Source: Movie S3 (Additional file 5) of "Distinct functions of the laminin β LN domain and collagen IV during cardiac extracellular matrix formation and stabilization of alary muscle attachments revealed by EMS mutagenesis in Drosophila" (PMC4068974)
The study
The authors screened EMS-mutagenised Drosophila for embryonic heart and muscle abnormalities, and study mutants in LanB1 (laminin beta chain) and Cg25C (a collagen IV chain), using live reporters and antibody staining.

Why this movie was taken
It is one of the live recordings of heart formation, here a LanB1 S0733 mutant embryo (missense change in the laminin LN domain; label S0733), focused on the posterior part of the developing heart. A companion movie shows another embryo of this genotype. Green: Hand-GFP, in cardioblasts, pericardial cells and nuclei of circular visceral muscle, plus tinC*-GFP in cardioblasts. Red: org-1-SM-RFP, in alary muscles (which link heart and epidermis) and some body wall muscles, and HLH54F-LVM-RFP, in longitudinal visceral muscles of the gut. Single panel; confocal z-stacks, about 20 sections 3 µm apart. Printed clock 00:00 to 11:30, read as h:min (units not stated). No scale bar. White arrows were added by the authors.

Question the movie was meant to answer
How do the heart cells, pericardial cells and alary muscles move, and how are they positioned relative to each other over time, in this mutant?

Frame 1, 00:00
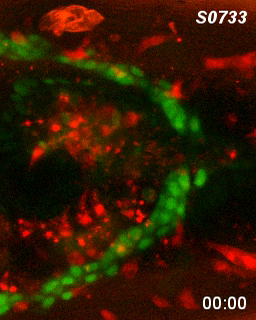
The posterior part of the embryonic heart is being built here from two mirror-image rows of mesodermal cells. During normal dorsal closure, cardioblasts travel toward the dorsal midline with the overlying epidermis, meet their partners and enclose a lumen. Pericardial cells flank them, and alary muscles tether the heart to the lateral epidermis. Basement membrane should help hold these tissues together. LanB1 encodes the fly's only laminin beta chain (PMC8762229), and LN domains link laminin trimers into networks, so this missense change probably weakens the matrix rather than cell identity. The movie tests whether the cells still migrate, align and stay attached.

At the start the heart is still open: the Hand-GFP/tinC*-GFP rows lie far apart anteriorly and curve toward each other posteriorly, where a gap remains. Each row is largely continuous, so cardiac cells have been specified and assembled despite the mutation. Separate GFP-positive cells along the outer edges and at the rear tips are probably pericardial cells. Org-1-RFP cells sit at intervals against the rows' outer sides, as expected of young alary muscles. Between the rows, the HLH54F-RFP signal is clumped and punctate, with few elongated fibres; these are probably visceral muscle cells plus cell fragments. The study's wild-type recording also shows clumps and specks here early on, though apparently fewer, so this scatter alone does not show a laminin defect.

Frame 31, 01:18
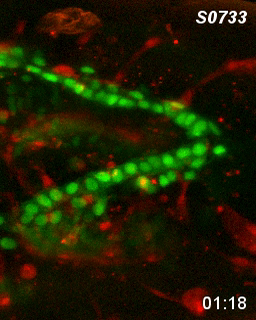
The posterior heart is closing: both cardioblast rows travel toward the midline and narrow the rear gap from about four cell widths to about one, while the front stays wide open. The tips approach from the outset and slow only as they come close, after about an hour. Dorsal closure of the epidermis probably carries the rows, with cardioblasts adding their own migration. The rows also straighten and thin into beadlike files, so cardioblast cohesion and collective movement survive this laminin defect so far.

Outside the files, pericardial cells become easier to tell apart, and several beside one row sit with gaps from the cardioblasts, perhaps an early sign of weak matrix attachment. Alary muscles keep contact near the rear: one blunt org-1-RFP cell now joins a thin strand running laterally, probably drawn out as the heart moves medially while its outer end stays anchored.

HLH54F-RFP clumps partly give way to curved bands alongside faint GFP, suggesting visceral muscle spreading over the gut, although a change in the tissue depth captured could contribute.

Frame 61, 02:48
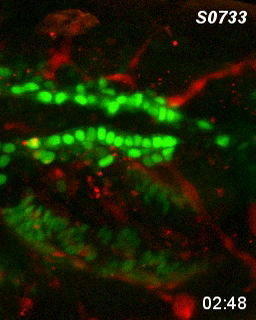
The two cardioblast rows swing from a V into nearly parallel files, as the wide-open front catches up with the rear. The rear tips touch, at least in this projection, between about 01:40 and 02:12, but contact is not secured: from about 02:18 they part again and shift forward, leaving two GFP-positive cells behind. By 02:48 the files remain roughly two or three cell widths apart. In the study's wild-type recording the rear tips stay joined. Reopening therefore points to weak adhesion or an unusual pull; the forward shift of the whole heart, which starts at the same time, could contribute.

One row becomes a tightly packed, arched file, while the other kinks and clumps, with gaps further forward. Cohesion thus looks uneven, consistent with weak matrix support.

The rear alary muscles lengthen into continuous cables reaching the heart, but an anterior one now sits apart from its row, possibly losing its hold. Some pericardial cells also lie away from the file.

Circular visceral muscle nuclei line up in ranks beside the heart, with HLH54F-RFP signal along the gut edge, so gut muscle still organises.

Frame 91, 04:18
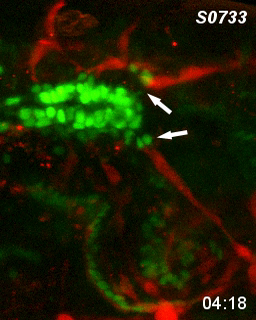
The posterior heart now closes at its rear but starts to pull away from its lateral supports. Between about 03:18 and 03:33 the cardioblast tips bridge the midline, making a U. The rows then draw together and pack into a shorter, stacked mass, leaving a dark slit that could be lumen or unclosed space. The earlier loss of contact was therefore temporary. One of the two trailing cells appears to have rejoined the tip, while the other drifts rearward, farther from the heart.

As the heart shifts forward, the rear alary muscles stay taut and laterally anchored. From about 03:42 a gap opens on one side (first arrow), with a faint GFP-positive, probably pericardial, cell still at the muscle's tip. By 04:18 similar cells stand away from the opposite side (second arrow). The weak link thus appears to be pericardial cell to cardioblast, rather than muscle to pericardial cell, probably because defective laminin matrix yields under tension.

The more anterior alary muscles still spread branches toward the heart, while the gut wall, marked by visceral muscle nuclei, folds deeply.

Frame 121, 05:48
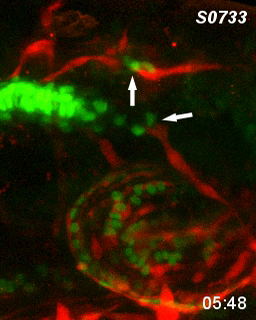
The heart closes along its length while its rear pulls out of its lateral moorings. Cardioblasts bridge the midline slit by about 04:48, and by 05:48 the rows form one dense mass with a tapering rear. A dim oval ringed by brighter cardioblasts near the rear, clearest around 04:51–05:06, could be a brief view of a lumen, but no lumen is resolved at the end. Midline adhesion evidently survives the laminin defect.

The mass keeps shifting forward, but the rearmost alary muscles do not follow. On one side their probable pericardial cells stay clustered on the muscle, far from the heart (first arrow); another cell leaves the heart's shoulder from about 04:36 and joins this cluster by about 05:24, either pulled across or migrating. On the other, a short chain of GFP-positive cells is drawn out into separate cells, the last still beside the muscle tip (second arrow). Pericardial cells thus lose hold of one another as well as of cardioblasts, while their muscle attachment persists, as weak matrix under tension would predict.

More anterior alary muscles keep thin arms on the heart's flank. On the first muscle's side one arm arches from the flank to that muscle's pericardial cells, so an indirect link remains. Meanwhile the gut rounds into a chamber, its visceral nuclei in ranks and its longitudinal fibres aligned.

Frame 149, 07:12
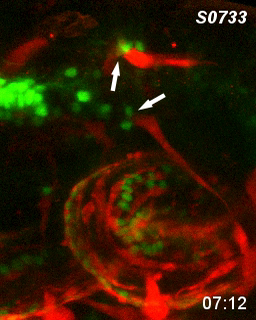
The heart keeps withdrawing forward and is now separated from its rear attachments by a wide gap. The cardioblast mass stays compact and moves several cell widths while the gut barely shifts, so this is not simply drift of the embryo. It leaves a string of single GFP-positive cells. From about 06:18 the brightest, a pericardial cell or stray cardioblast, trails a thin GFP-positive thread toward the heart. The thread lengthens as the gap grows and dims at times, but a faint line still runs out from the heart at 07:06–07:12, so this parting may be incomplete.

Pericardial cells still cap both rear alary muscles (arrows), again placing the weak link on the heart side. One muscle shortens and thickens at its tip, probably recoiling as tension falls; the other smooths into a slender cable with a broad end, so it may still be under pull.

The thin alary arm arching from the heart's flank to the first muscle's pericardial cells disappears abruptly between 06:24 and 06:30, leaving a stub beside them. It probably snapped, although loss from the imaged depth is possible; either way the last visible alary link between that rear muscle and the heart is gone. Gut longitudinal muscles meanwhile form more continuous bands, so gut muscle organisation continues.

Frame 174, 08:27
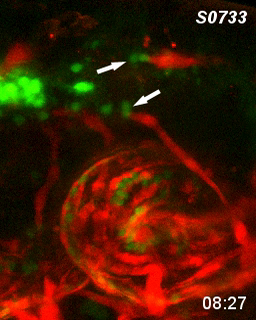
The heart stops withdrawing soon after the interval begins, and the gap behind it persists instead of healing. From about 07:20 the cardioblast mass moves forward by less than a cell width, still compact, and the stray GFP-positive cells hold nearly the same spacing. The brightest remains linked toward the heart by a faint thread but does not rejoin it, so the pull that separated them has probably eased.

The embryo starts to jerk: at 07:30 the heart and stray cells are displaced during a single scan and are back by the next, with smaller shifts afterward. This probably marks the start of body-muscle contractions.

The first rear muscle looks short and broad at 08:09, long again from 08:12 to 08:24, and short again at 08:27. Changes this fast and reversible fit twitching or rolling through the imaged depth better than lasting recoil, and its pericardial cells stay in front of it (first arrow). The second remains a long cable, its pericardial cells drawn together at its tip (second arrow), so this junction outlasts the cardiac one.

On the second muscle's side, a thin alary strand farther forward becomes continuous to the heart's flank. Gut longitudinal muscle bands thicken around the folded wall.

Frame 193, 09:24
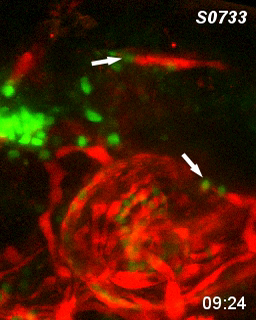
The second rear alary muscle now breaks free: the pericardial chain joining it to the heart's side splits. Until 09:21 the muscle is still a long, taut cable, apart from brief loosenings at its tip around 09:06 and 09:18. By 09:24 it has snapped back toward its lateral end, within one three-minute step. Two pericardial cells travel with its tip (second arrow) and two stay near the heart. Such speed fits elastic recoil or contraction better than migration, with failure between pericardial cells while the muscle junction holds.

In that same step the cardioblast mass and stray cells swing toward this side by nearly two cell widths, far more than the gut does. Body movement probably contributed and may have triggered the break. On the opposite side, a more forward alary muscle does not follow the swing: it ends on a bright GFP-positive cell, with an open gap of two to three cell widths to the heart, so its cardiac attachment also looks lost.

The first rear muscle stays shortened from about 08:36 to 09:03, then lengthens again with its pericardial cells still attached, so this too was reversible. Alary muscle arms near the heart's other flank persist.

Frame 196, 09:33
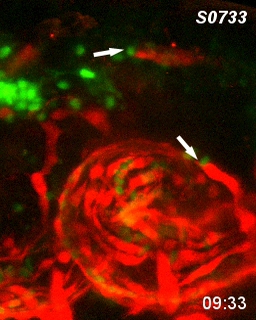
The heart and its still-attached neighbours swing back toward the first rear muscle's side, in two steps around 09:24–09:27 and 09:30–09:33. The gut follows by a smaller amount. Reversing direction this fast fits rolling or twitching of the body wall, not cell migration.

The broken chain does not rejoin. The second muscle moves medially with its pericardial cells still at its tip (second arrow), while their former partners stay near the heart. Because the muscle regains some ground, body movement probably accounted for part of its snap-back, but most of its length is not recovered.

A further GFP-positive cell, faint against the rear of the cardioblast mass at first, becomes distinct and sits farther off by 09:33, so shedding may continue, though rotation could simply expose it. On the gut-facing flank, pericardial cells and alary arms shift with the heart, so those contacts survive the motion. The first muscle's broadening is probably focal blur, as its pericardial cells remain attached.

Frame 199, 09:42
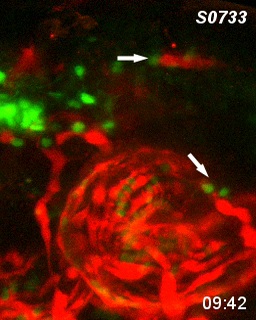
The heart rolls again toward the second rear muscle's side, and the muscles' differing responses show which links still carry load. Until 09:39 the shift is small, but the first rear muscle almost vanishes at 09:36 and then returns, so the body is also rotating through the imaged depth. By 09:42 the cardioblasts and stray cells have swung over together, with the gut moving less, again fitting body movement rather than migration.

The second muscle, untethered from the heart, now buckles into a short, kinked shape, as a slack cable would. Its two pericardial cells stay close to its tip (second arrow).

The first muscle reappears farther back with one pericardial cell at its tip (first arrow), while a neighbouring GFP-positive cell remains nearer the heart. Their gap roughly doubles, suggesting that this chain is also splitting between pericardial cells, though the brief fade makes cell identity uncertain.

On the gut-facing flank, branched alary arms and adjacent pericardial cells travel with the heart, so attachment there still withstands the motion.

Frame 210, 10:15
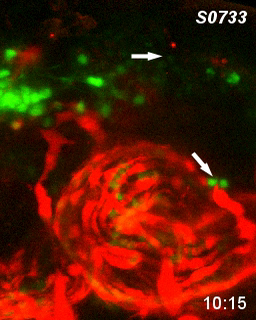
The heart's surroundings are jolted once more around 10:00, and the cardiac side and the second rear muscle come through it with their contacts unchanged. The cardioblasts, nearby alary arms and gut all shift and deform within one time step, then largely return by 10:03. This fits a body-wall or gut contraction rather than migration.

The first rear muscle, still visible at 09:57, is lost from view at 10:00 and has not returned by 10:15 (first arrow); only specks of org-1-RFP remain farther back. It has probably rolled out of the imaged depth or recoiled, since nothing shows it dying. GFP-positive cells appear near its former course from about 10:06, possibly its pericardial cells, but their identity is uncertain.

The second muscle loses some of its kink yet keeps both pericardial cells at its tip (second arrow), again showing that this junction holds. The stray cells behind the heart have not rejoined it, and one is now distinct farther back. On the gut-facing flank, branched alary arms persist.

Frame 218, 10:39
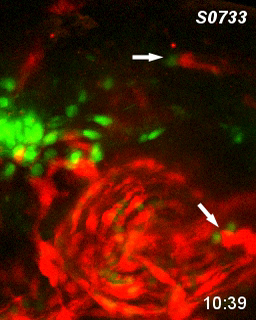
The first rear muscle was displaced, not lost: org-1-RFP reappears at 10:18, fades through 10:36 and at 10:39 again forms a clear cable with a dim GFP-positive, probably pericardial, cell at its tip (first arrow). Rotation out of the imaged depth therefore explains its absence, and its pericardial contact probably survived.

The heart is jolted twice. At 10:21 heart and gut are displaced and doubled within one scan and are back by 10:24. At 10:39 cardioblasts, stray cells, gut-facing alary arms and the second muscle swing together toward the second muscle's side, the largest shift so far, about four cell widths for the heart and less for the gut, again fitting body contraction or rolling. The first muscle's tip barely moves, as expected if it is anchored only laterally, though rolling could also hide its motion. The more forward alary muscle on that side is also left behind, and a gap lies between its end and the heart.

The second muscle's two pericardial cells spread to either side of its bent tip around 10:24 but stay with it (second arrow). More GFP-positive cells become distinct beside the heart's rear at 10:39, probably exposed by rotation rather than newly shed. Alary arms on the gut-facing flank stay beside those cells despite the jolt.

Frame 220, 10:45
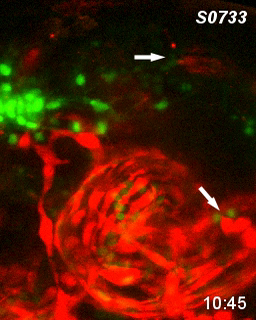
The heart swings back toward the first rear muscle's side in one step by 10:42, then holds still to 10:45. The stray cells move with it, and the gut and second rear muscle shift less, so body contraction or rolling again explains the motion better than migration.

The move works as a brief load test. On the gut-facing flank, the alary muscle running laterally from the heart is drawn into a longer, thinner cable, as expected of an elastic link still held at both ends. Pericardial cells stay between its neighbouring arms and the cardioblasts, so matrix adhesion there probably still carries tension.

The second rear muscle keeps both pericardial cells at its bent tip (second arrow). The first muscle's tip barely moves, but the muscle becomes faint and streaky and its pericardial cell dims (first arrow), probably because it is rotating out of the imaged depth.

Fewer separate GFP-positive cells are now distinct behind the heart, which supports rotation rather than new shedding at 10:39.

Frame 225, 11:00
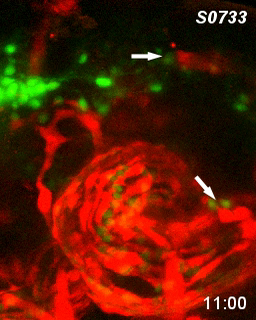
The heart rests, then is rocked again. From 10:45 to 10:54 it barely shifts; by 10:57 cardioblasts, stray cells and the gut-facing alary arms dip toward the second rear muscle's side, and by 11:00 they swing farther back the other way. The gut and second muscle follow by less, so body contraction or rolling still explains this best.

The roll brings more of the forward alary muscle on the far flank into view by 11:00, as an org-1-RFP cable running laterally from beside the cardioblasts. Its end abuts them only now, when the heart swings toward it; earlier swings away opened a gap of two or more cell widths. It is therefore probably no longer a firm tether, and secure attachment is seen mainly on the gut-facing flank. There, the looped alary arms and neighbouring pericardial cells move together, so their contacts survive, although the muscle's thin outer part is no longer distinct.

The first rear muscle becomes clear again with its dim, probable pericardial cell (first arrow), supporting rotation as the cause of its fading. The second keeps both pericardial cells (second arrow). The stray GFP-positive cells still have not closed the rear gap.

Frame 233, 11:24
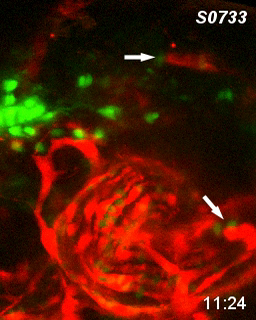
The heart keeps being rocked without regaining its rear attachments. Cardioblasts dip toward the second rear muscle's side at 11:03, swing back by 11:09, are jolted again at 11:15, then dip farther by 11:24. The stray cells follow, so body contraction or rolling still explains these moves.

On the gut-facing flank, the alary muscle's thin outer part kinks at 11:09 and straightens by 11:12, either slackening briefly or moving during the scan. At 11:24 it runs continuously outward from its looped arms beside the heart, with pericardial cells still alongside, so that link endures. On the far flank the forward alary muscle again stands apart from the dipping heart.

The first rear muscle fades, appears as a longer cable nearer the heart at 11:21, then returns by 11:24 with its dim, probable pericardial cell (first arrow). This again fits rolling. The second keeps both pericardial cells (second arrow).

The faint GFP-positive thread from the heart's tip toward the brightest stray cell is visible in most of these frames. Its persistence through repeated jolts fits a lasting, stretchable connection, too weak to close the gap.

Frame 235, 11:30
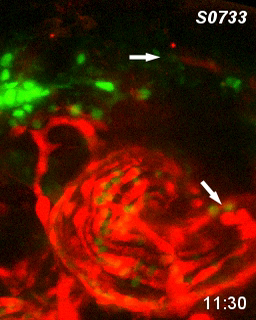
The heart ends the recording closed into one mass but still unmoored at its rear. It barely shifts to 11:27, then swings toward the first rear muscle's side by 11:30. The stray cells move with it and the gut and second rear muscle follow by somewhat less, again fitting body contraction or rolling.

The thread from the heart's tip still nearly spans the gap to the brightest stray cell. That cell tapers toward the heart at 11:27 and lies elongated along the same line at 11:30, strengthening the case for a real, probably stretched link, though the gap does not shorten.

On the gut-facing flank, the looped alary arms, pericardial cells and outer cable move together, still connected. The first rear muscle thins and fades with its pericardial cell (first arrow), and the far-flank alary muscle also dims, probably both by rolling. The second keeps both pericardial cells (second arrow).

Overall, cardioblast cohesion outlasts rear pericardial attachment, consistent with weakened laminin matrix. In the study's wild-type recording the rear alary muscles stay on a stationary heart tip even when the body jerks, and the companion mutant loses them as here, so movement alone does not explain the detachment.

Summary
The heart forms when two cardioblast rows meet at the midline, while pericardial cells and alary muscles link it to the lateral epidermis. Laminin-containing matrix probably helps these links bear load. In this LanB1 mutant, the rows start far apart anteriorly (00:00) and travel medially. Their rear tips touch at about 01:40–02:12, part from 02:18, then bridge around 03:18–03:33, and by 05:48 the cardioblasts form one dense mass, with no lumen resolved. The heart shifts forward from about 02:15 to 07:20, many cell widths in all, and from about 03:42 its rear separates from its lateral supports, leaving GFP-positive cells strung behind. Pericardial cells stay on the rear alary muscles (05:48). An alary arm still linking the heart's flank to the first muscle's pericardial cells vanishes at 06:24–06:30. The second muscle's pericardial chain splits at 09:21–09:24, during a swing of the heart, and the muscle shortens. Jerks begin around 07:30 and recur to the end, probably from body contraction or rolling. The rear gap never heals (11:30), but alary arms on the gut-facing flank stay with the heart, and gut longitudinal muscles become more continuous.

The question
The movie answers most of this. Cardioblasts migrate medially and merge (00:00–05:48), and withdraw forward as a group. Rear pericardial cells stay behind at the alary muscle tips, far from the heart (arrows, 05:48 and 09:33), or become isolated between heart and muscle. The rear muscles keep their lateral position but lose their link to the heart; the second shortens by 09:24, still carrying two pericardial cells at 10:39 and 11:30. Gut-facing forward alary arms and neighbouring pericardial cells move with the heart, whereas the forward muscle on the other flank is left behind when the heart swings away (09:24, 10:39). Rolling and changing depth obscure the first rear muscle and some cell identities. The study's wild-type recording keeps its rear tip in place and its rear alary muscles attached, even during late jerks. A companion LanB1 mutant shows the same withdrawal and detachment, and a later review also lists laminin B1 among genes needed for alary attachment (PMC10822924). Without a rescue, this movie alone cannot show that laminin loss is the cause.

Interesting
1. Contacts fail selectively: pericardial cells leave cardioblasts and one another, yet stay on alary muscle. The muscle junction may use different adhesion or more residual matrix. In the companion double mutant without alary muscle fibres, only one pericardial cell is marked far from the heart, so the muscles probably pull these cells outward. The pattern is fairly certain, the adhesion mechanism is not. Compare laminin, collagen IV and integrin at each junction, and restore LanB1 in mutants.

2. The heart withdraws forward while the gut shifts little. The rear tip also withdraws in both companion mutants, including the one without alary muscle fibres, but not in the wild type, so alary pull is not required. Cardioblast compaction or forward tissue tension, unopposed by matrix, could drive it. I am fairly sure of the movement but unsure of its source. Laser-cut the heart ahead of its rear before 03:42, in mutant and control embryos, and measure recoil.

3. A thin GFP-positive thread links the heart almost to a stray cell. It is visible from about 06:18, intermittently at first and steadily after about 10:15, and outlasts repeated jerks. It is probably a surviving tether, though a protrusion is possible, and the cell could be pericardial or a cardioblast. I am fairly sure the thread is real. Image a membrane reporter at finer depth with cardioblast- and pericardial-specific markers, then cut the thread.

